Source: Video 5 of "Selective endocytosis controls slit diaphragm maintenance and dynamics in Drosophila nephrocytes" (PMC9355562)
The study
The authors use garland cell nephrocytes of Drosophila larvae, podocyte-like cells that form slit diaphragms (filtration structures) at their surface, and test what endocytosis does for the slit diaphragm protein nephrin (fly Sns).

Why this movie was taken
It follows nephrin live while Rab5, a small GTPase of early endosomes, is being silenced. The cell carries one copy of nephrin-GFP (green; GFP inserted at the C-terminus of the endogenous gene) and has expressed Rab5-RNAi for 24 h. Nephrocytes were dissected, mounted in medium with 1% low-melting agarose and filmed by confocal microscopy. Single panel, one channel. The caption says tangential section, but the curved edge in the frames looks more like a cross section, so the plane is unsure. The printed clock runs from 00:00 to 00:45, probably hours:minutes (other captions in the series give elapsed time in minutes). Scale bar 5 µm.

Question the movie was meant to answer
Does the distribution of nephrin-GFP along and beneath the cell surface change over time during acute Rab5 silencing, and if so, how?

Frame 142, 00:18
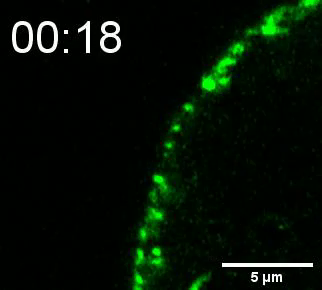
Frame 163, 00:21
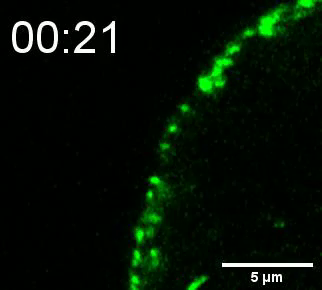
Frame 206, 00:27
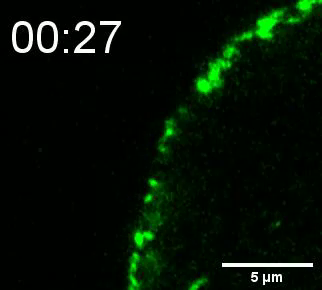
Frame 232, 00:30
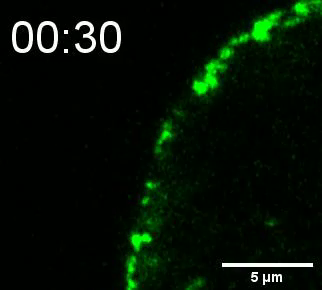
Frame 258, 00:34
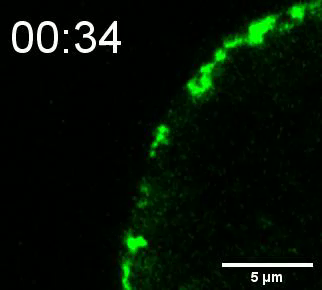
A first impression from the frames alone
One minor nephrin dot grows in place into a dominant cluster while its neighbours fade without moving. Seen: three small dots about 1.1-1.3 µm apart hold position until about frame 185. The dot nearest the hook then blurs and is lost (frames 206-258). The middle position gains a second spot (194-214), becomes a compact cluster (243-262) and ends as one of the brightest objects on the edge. The outer dots thin to a tail and then to haze. Measured against the upper clump, the C lies close to where the middle dot was, so the dot did not migrate. Inference: this resembles winner-take-all coarsening, with stable slit diaphragm patches capturing or retaining nephrin while weaker ones disassemble. If real, blocked Rab5 traffic would let nephrin partition between a few anchored clusters and a diffuse pool instead of simply moving inward. A section drifting onto a bright patch and off its neighbours could look the same.

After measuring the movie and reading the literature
One nephrin dot brightens while its neighbours fade
In one optical slice of one fly kidney-like cell lacking Rab5, a small spot of the filter protein nephrin becomes a bright C-shaped cluster without moving while the spots beside it fade, but a slice slipping about one micrometre along fixed filter lines could look the same, and the paper already shows this event as "fusion and cluster formation".

What cannot be tested comes first. There is no z-stack, membrane marker or unsaturated total for this movie, so neither slippage of the plane nor transfer of nephrin between dots can be measured. The count is one event in one cell, with no repeat in five other movies.

Slit diaphragms of garland nephrocytes run as lines over the cell surface. A cross section cuts them into dots, and a dot can brighten because nephrin gathers there or because another part of a line enters the slice.

The first reader's description holds in this plane. After registration, the dot nearest the hook (U) stays within 0.2 µm until frames 214-218 and then disappears. The lowest (L) shifts by no more than 0.35 µm and thins by about 40%. The middle dot (M) gains a second spot at frames 209-214, 1.0 µm from U while U is still visible, and becomes a C. Its area rises from 0.16 to 1.04 µm2 and its signal at least 3.2-fold. Its distance to the lower fork is 6.14 µm before and 6.18 µm after.

The cause is open. M gains at least 49 units while U and L lose about 26, and the upper clump and the stretch below L also lose about half or more while the fork doubles. The edge profile decorrelates to 0.32. With one criterion (one position up 2x, both neighbours down to 0.7x), sliding a virtual section 1 µm over static Video 4 frames gives 63 of 15,994 positions, while real time on that Rab5-RNAi surface gives 0 of 1,998; for Video 3 the figures are 185 of 36,836 and 2 of 6,134. So sliding makes such events more readily than time does, but they are rare either way, and control Video 1 gave only 4 of 16,728. The Video 4 cell was also chosen for a mild phenotype. The largest gains in Video 3 lie on its shifting rim, and the control cross section changes outline late despite autofocus. I favour slippage of section and surface (0.50).

Clustering as the authors describe remains possible (0.28). Coarsening through a diffuse pool has weak support (0.10): M was the tallest peak before U was lost, but the lowest earlier, and the largest clump shrank.

The event is already in print. Figure 4D uses this movie with arrowheads on these dots and on the final C, as fusion and cluster formation before gaps. What is added is narrow: in this plane U fades in place instead of joining M. Aggregation of slit diaphragm proteins after loss of Rab5 is established in fly nephrocytes, and nephrin clusters coalesce on artificial bilayers. Fast z-stacks with unsaturated totals and a membrane marker would settle the matter.

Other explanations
A. The authors' view: local fusion or clustering of nephrin before gaps open (0.28). For: fixed Rab5-RNAi and dominant-negative Rab5 cells show thickened lines, clumps and bare areas; the two M cores draw into one object; L is joined to M by a tail. Against: U never travels to M, so simple fusion of all the arrowed dots is not seen; 0 of 1,998 such events on the other Rab5-RNAi surface.
B. Winner-take-all coarsening through a mobile pool (0.10). For: position pinned, U fades in place, haze present; M was the tallest of the three peaks by frames 171-184, before U was lost; nephrin clusters can coalesce in a reconstituted system. Against: M was the lowest peak in frames 29-107; the two-neighbour budget does not close; the much larger upper clump lost signal while M gained; no repeat in 5 movies; saturation and a single plane prevent mass accounting.
C. Independent local breakdown of U and L with unrelated membrane folding at M (0.11). For: bare areas are real in fixed cells; Video 6 shows moving infolded nephrin strands. Against: no membrane marker to test it.
D. Bleaching, display scaling or file splicing (below 0.01). Overall signal does not fall, and gains and losses occur in the same frames. Repeated frames are frame-rate padding.

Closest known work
Nearest: PMC9355562 (opened): same movie and same event, read as fusion and clustering. Left as new: only the measurement that, in this plane, U does not move into M and M stays pinned.
PMC8111712 (passages opened): silencing clathrin, dynamin, AP-2, Rab5 or Rab11 turns fly slit diaphragm proteins (Pyd, Sns) into aggregates and thins the surface pattern; immunolabelled cells, no live series in the passages returned.
PMC10851022 (passages opened): Rab5 and other endocytic knockdowns send ZO-1 into ectopic aggregates; no dynamics in the passages read.
PMC4238058 (passages opened): phosphorylated nephrin with Nck and N-WASP forms clusters on supported bilayers that coalesce; in vitro, and by coalescence rather than growth of one cluster as neighbours fade in place.
PMC8710305 (abstract only): CUBAM loss mislocalises slit diaphragms with enlarged membrane ingressions.
Five searches showed no report of coarsening of slit diaphragm clusters in living nephrocytes; weak evidence of absence.

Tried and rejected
Circle fits to the visible arc as a z-drift gauge: fitted radius wandered 319-436 px, not used. Conservation of signal among U, M and L: fails, and M is saturated. Migration of U into M: rejected, since U and M's second spot coexist 1.0 µm apart. Bleaching: rejected. Video 2 as a negative control for dots: rim is continuous; its rim correlation is low from the start, so it is weak support. First event count on single static frames (9 of 2,124 in Video 4, 36 of 6,371 in Video 3, 0 in Video 1) was replaced by a larger count on several frames with a matched real-time count. The 3.38x patch in Video 3 first looked like a surface gain; it was traced to the shifting cell rim by locating the three largest gains there.

